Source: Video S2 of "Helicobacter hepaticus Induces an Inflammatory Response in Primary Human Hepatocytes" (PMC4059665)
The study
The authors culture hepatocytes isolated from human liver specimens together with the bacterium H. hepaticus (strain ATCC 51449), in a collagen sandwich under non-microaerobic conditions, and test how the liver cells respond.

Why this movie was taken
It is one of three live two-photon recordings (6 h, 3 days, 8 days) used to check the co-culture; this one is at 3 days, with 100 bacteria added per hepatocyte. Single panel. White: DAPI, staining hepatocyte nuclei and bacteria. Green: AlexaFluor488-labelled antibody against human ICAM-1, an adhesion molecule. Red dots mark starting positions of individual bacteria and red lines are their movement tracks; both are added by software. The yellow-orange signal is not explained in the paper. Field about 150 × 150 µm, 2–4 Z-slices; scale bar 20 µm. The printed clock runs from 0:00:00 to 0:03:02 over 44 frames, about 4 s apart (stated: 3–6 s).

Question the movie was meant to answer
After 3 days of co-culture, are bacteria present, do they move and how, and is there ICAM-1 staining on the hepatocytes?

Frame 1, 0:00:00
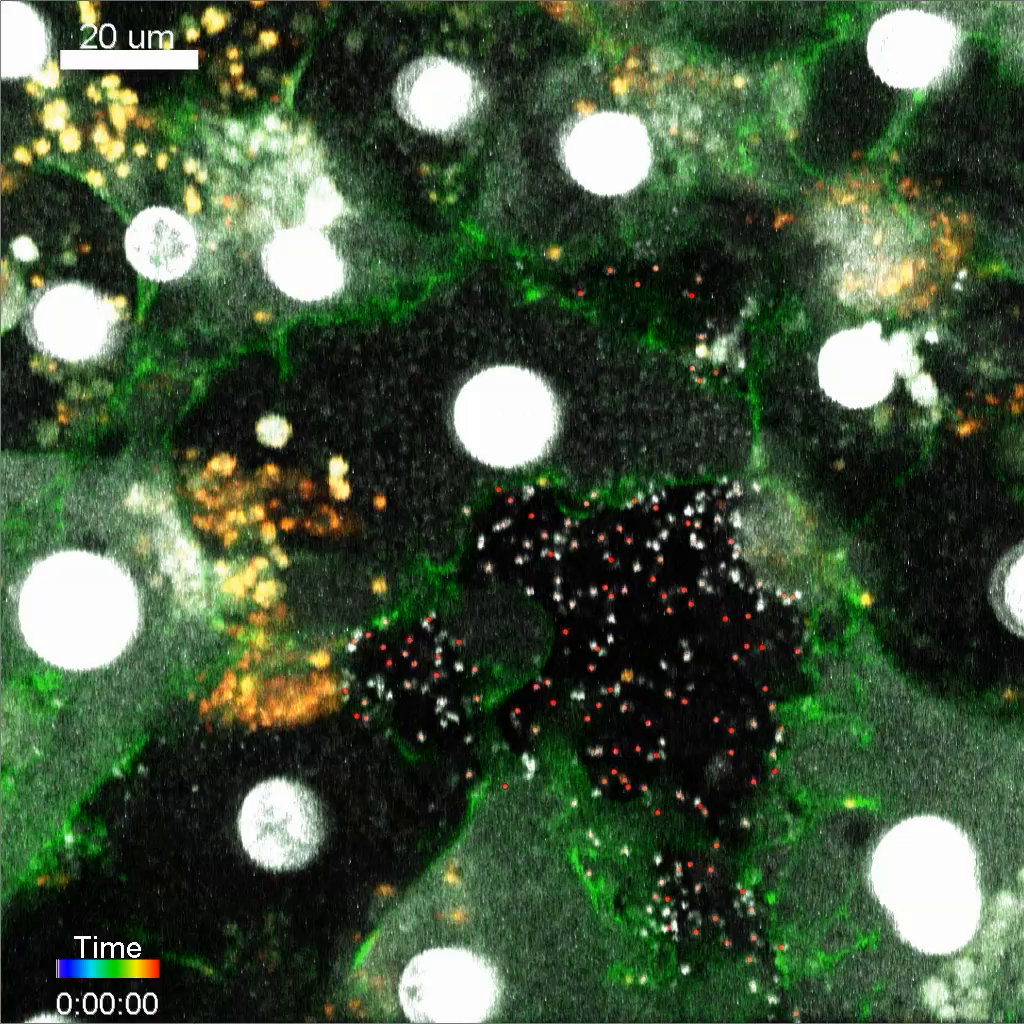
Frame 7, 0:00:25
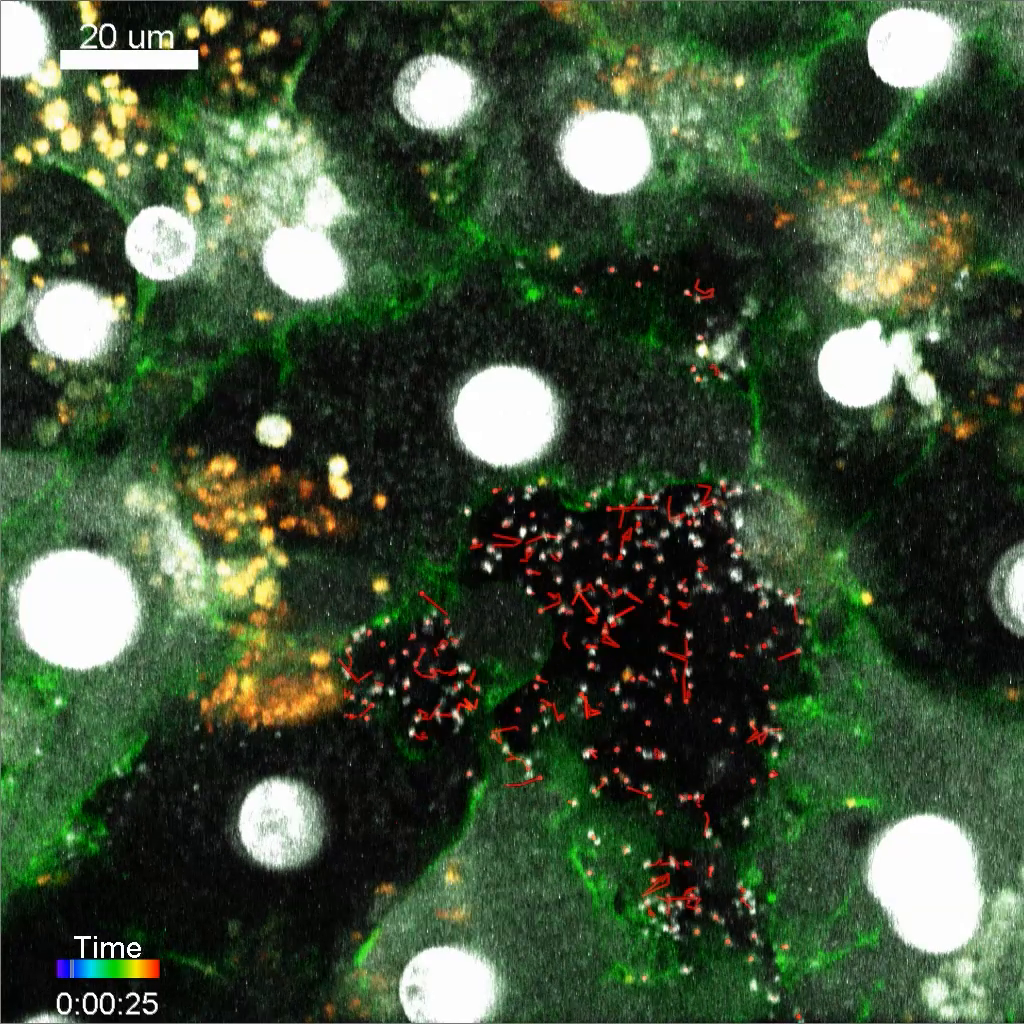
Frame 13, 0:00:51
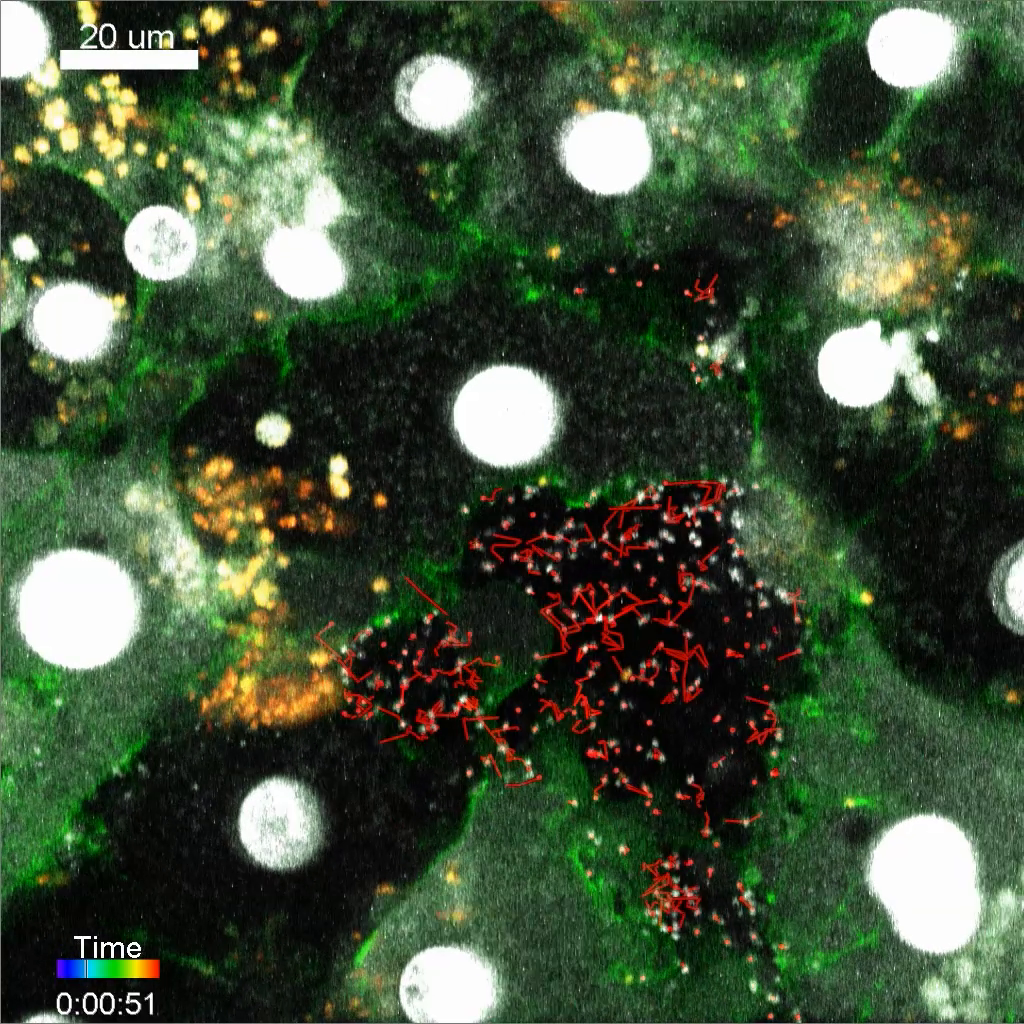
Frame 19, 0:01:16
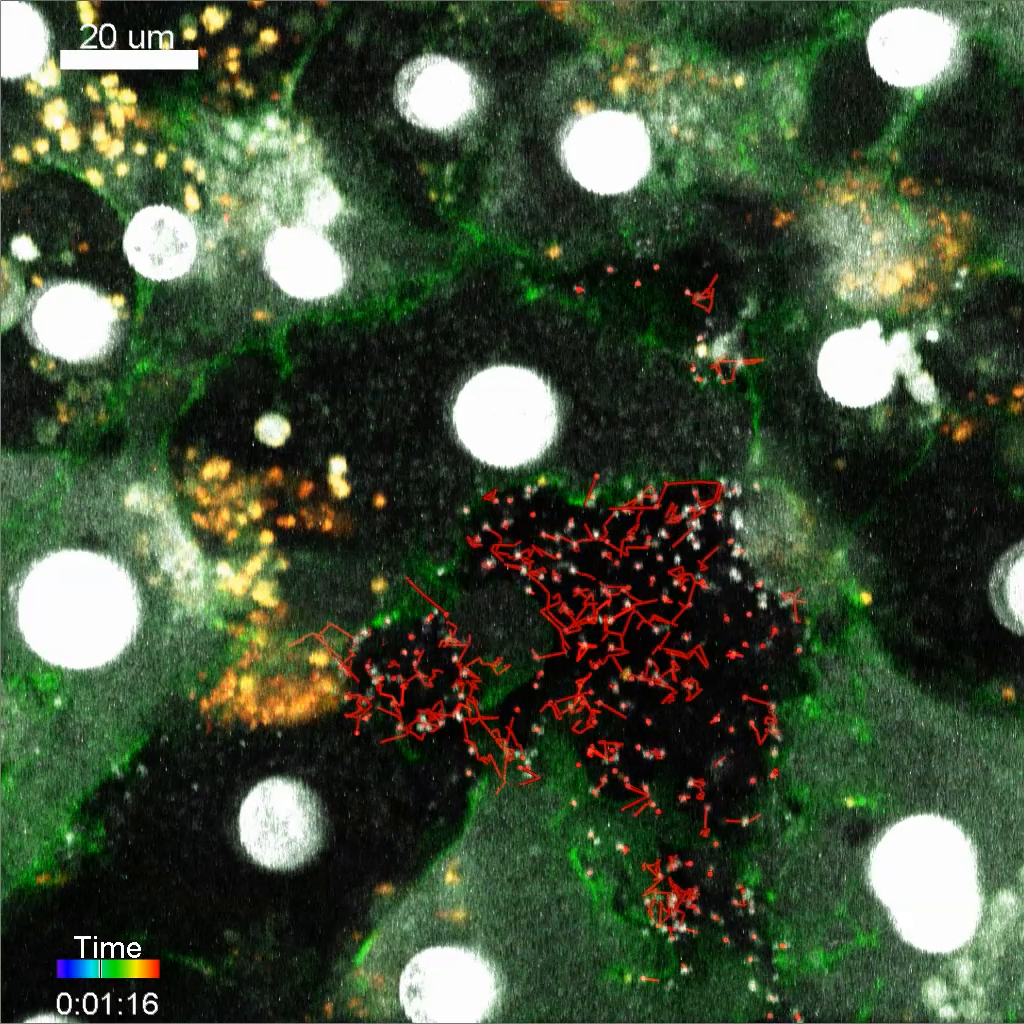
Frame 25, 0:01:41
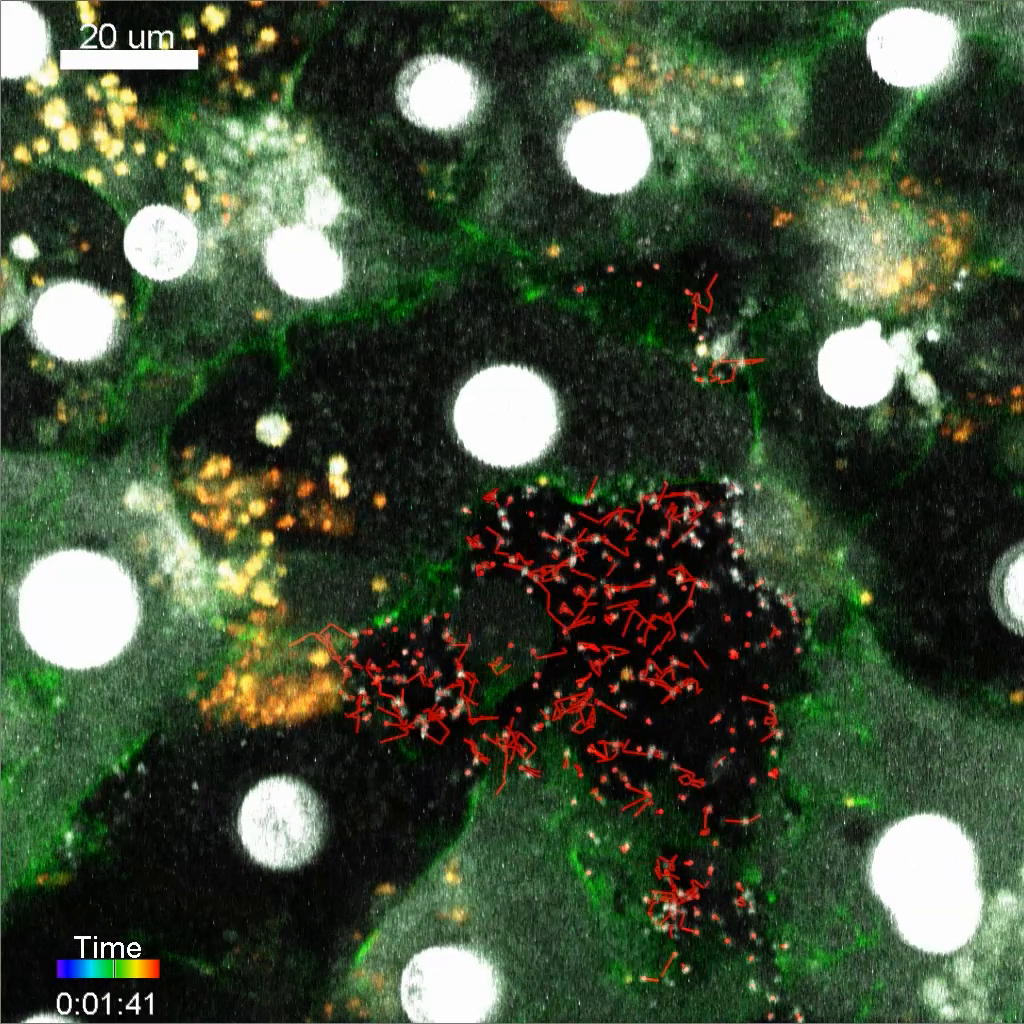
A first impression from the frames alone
Mobile and stationary bacteria are partly sorted into different halves of the same open gap. Seen: from about frame 8 to the end, tracks pile up in the half of the gap toward the rounded body and upper hepatocyte. Much of the open area toward the right-hand hepatocyte shows mostly dots with little or no track, and not only at the membrane margin. The pattern persists although older tracks are erased, so it is not just accumulation. Earlier notes contrast margin with interior; this is a regional difference inside the interior. Inference: the still zone may be where the optical section grazes a sloping cell surface, collagen or secreted matrix that holds bacteria, while the mobile zone is deeper fluid. Different physiological states of the bacteria are also possible.

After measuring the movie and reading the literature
Moving bacteria avoid one side of the gap
In one gap between human liver cells, moving bacteria were several times rarer on one side in all 44 frames of a three-minute movie, while stationary bacteria were about equally dense on both sides; the cause was not tested.

What is missing first: this recording has no depth stack, membrane or collagen signal, inert beads or viability dye. The pattern can be counted; its cause cannot be tested.

The first reader saw tracks crowding one side of a gap between hepatocytes and dots without tracks on the other. That regional difference is real in this one gap, but it is a shortage of swimmers rather than a sorting of two classes. I detected bacteria without the red overlay and asked whether each position stayed occupied. More than 3 µm from the edge there are 484 mobile detections on the left and 35 on the right; per area, left exceeds right in 44 of 44 frames, by 4-7x across four thresholds. Stationary sites number 10 left and 5 right, the same density, though these are few. The authors' tracks cover 23% of the left and 4.7% of the right. Drift, repeated frames and in-plane detection do not explain it.

The limits matter. Mobile density drops between x 665 and 710 but partly returns near the right margin, so the quiet zone is not cleanly bounded. About 30% of the mobile detections on the right lie beside recurrent sites and may be wobbling bacteria. I drew the zones after seeing the map.

Why do swimmers stay out? The quiet zone carries a faint haze, 8 grey levels against 4, from the first frames, and haze predicts fewer swimmers better than distance to the right-hand cell does. Stationary bacteria there are dimmer, as if at another depth. In a collagen sandwich imaged with 2-4 slices, a sloping cell flank, cell remnant or gel limiting the swimmers is the simplest inference, about 0.6. Against it: haze predicts nothing about mobility at 6 hours or 8 days, deeper haze within the gap does not lower mobility further, and the haze may be optical spill. Missed depth is the main rival. A repellent, regional bacterial decline and chance are less likely but not excluded.

It repeats in 0 of 2 other movies. At 6 hours none of 17,968 equal-shaped placements is as depleted; at 8 days 2% are, but few bacteria move there at all.

Fig. 1B shows the track-poor area without comment; the text speaks only of overall motility. The nearest opened work is Salmonella stopping at obstacles on host cells. What remains new is a local swimmer deficit in one gap, of modest interest.

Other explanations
1. Depth/focus only: on the right, swimmers lie outside or between the few slices. FOR: dimmer static spots, 2-4 slices. AGAINST: equal static site density and equal synthetic recovery, which test in-plane detection only, not missed depth. About 0.18.

2. Regional bacterial physiology (dying or dormant cells on the right). FOR: at 8 d 82% of gap detections are static, even in clear lumen. AGAINST: static site density is equal on both sides at 3 d (5 and 10 sites), and dead cells alone would not keep swimmers out. No viability dye. About 0.08.

3. Repellent or chemical gradient from the right-hand cell. FOR: mobile density falls toward that cell (about 3.5 beyond 12 µm, about 1.5 within 3 µm) and not toward the other cells. AGAINST: distance adds little once haze is included (0.15). No gradient measured. About 0.06.

4. Chance from few trajectories. FOR: one gap; independent swimmers cannot be counted at 4 s intervals; 2% of equal-shaped placements at 8 d are as depleted. AGAINST: all four quarters agree; 0 of 17,968 placements at 6 h. About 0.05.

5. Tracking, overlay or detection artefact. AGAINST: seen without the overlay at four thresholds. Some right-hand mobile detections may be wobbling static spots, which would make the true contrast larger. About 0.03.

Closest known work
Nearest opened: PMC3406100, Salmonella on HeLa cells swim near surfaces and stop at topological obstacles such as rounded cells. Same: host-cell shape decides where bacteria stop. Differs: there stopped bacteria accumulate at obstacles; here swimmers are missing from part of a gap at unchanged static density, in another species and in a collagen sandwich. That local swimmer deficit in one gap is all that is left as new.

PMC4059665 (source, passages and Figs 1, 4, 7 opened): same field in Fig. 1B; overall motility only.

PMC2669173 (opened): H. pylori, free-swimming and adherent populations. Same: two classes beside host cells. Differs: no map of swimmers within a gap.

PMC6502825 (opened): E. coli hop and are transiently trapped in porous media. Same: matrix can limit swimming. Differs: no host cells, transient trapping.

PMC12205082 (abstract only): trapping of Pseudomonas putida in agar. PMC10058440 (abstract only): motility of gastric Helicobacter.

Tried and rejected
- Vertical strips across the whole gap mixed zones and showed little contrast; P1 persistence was 0.80 in the right strip and 0.38-0.65 elsewhere at LoG>4.
- 'Sharp edge' claim withdrawn: density rebounds near the right margin.
- 'Haze predicts immobility' as a general rule rejected at 6 h and 8 d.
- 'Voids absent elsewhere' narrowed: true at 6 h, not at 8 d (6.4% of 8 d disc area is below a quarter of the mean, against 7.7% here and 0.1% at 6 h).
- Split-half stability is not special to this movie: r 0.56 here, 0.43 at 6 h, 0.25 at 8 d.
- Haze-static correlation is weak here (0.21) and 0.58 at 8 d, so any 'bacteria stick in haze' claim is stronger at 8 d than here.
- Tracking artefact, drift and in-plane detection bias rejected.
- Tile p values not used: tiles are spatially correlated.
- 8 d mobility maps in checks use its first 44 frames; a check uses all 64.

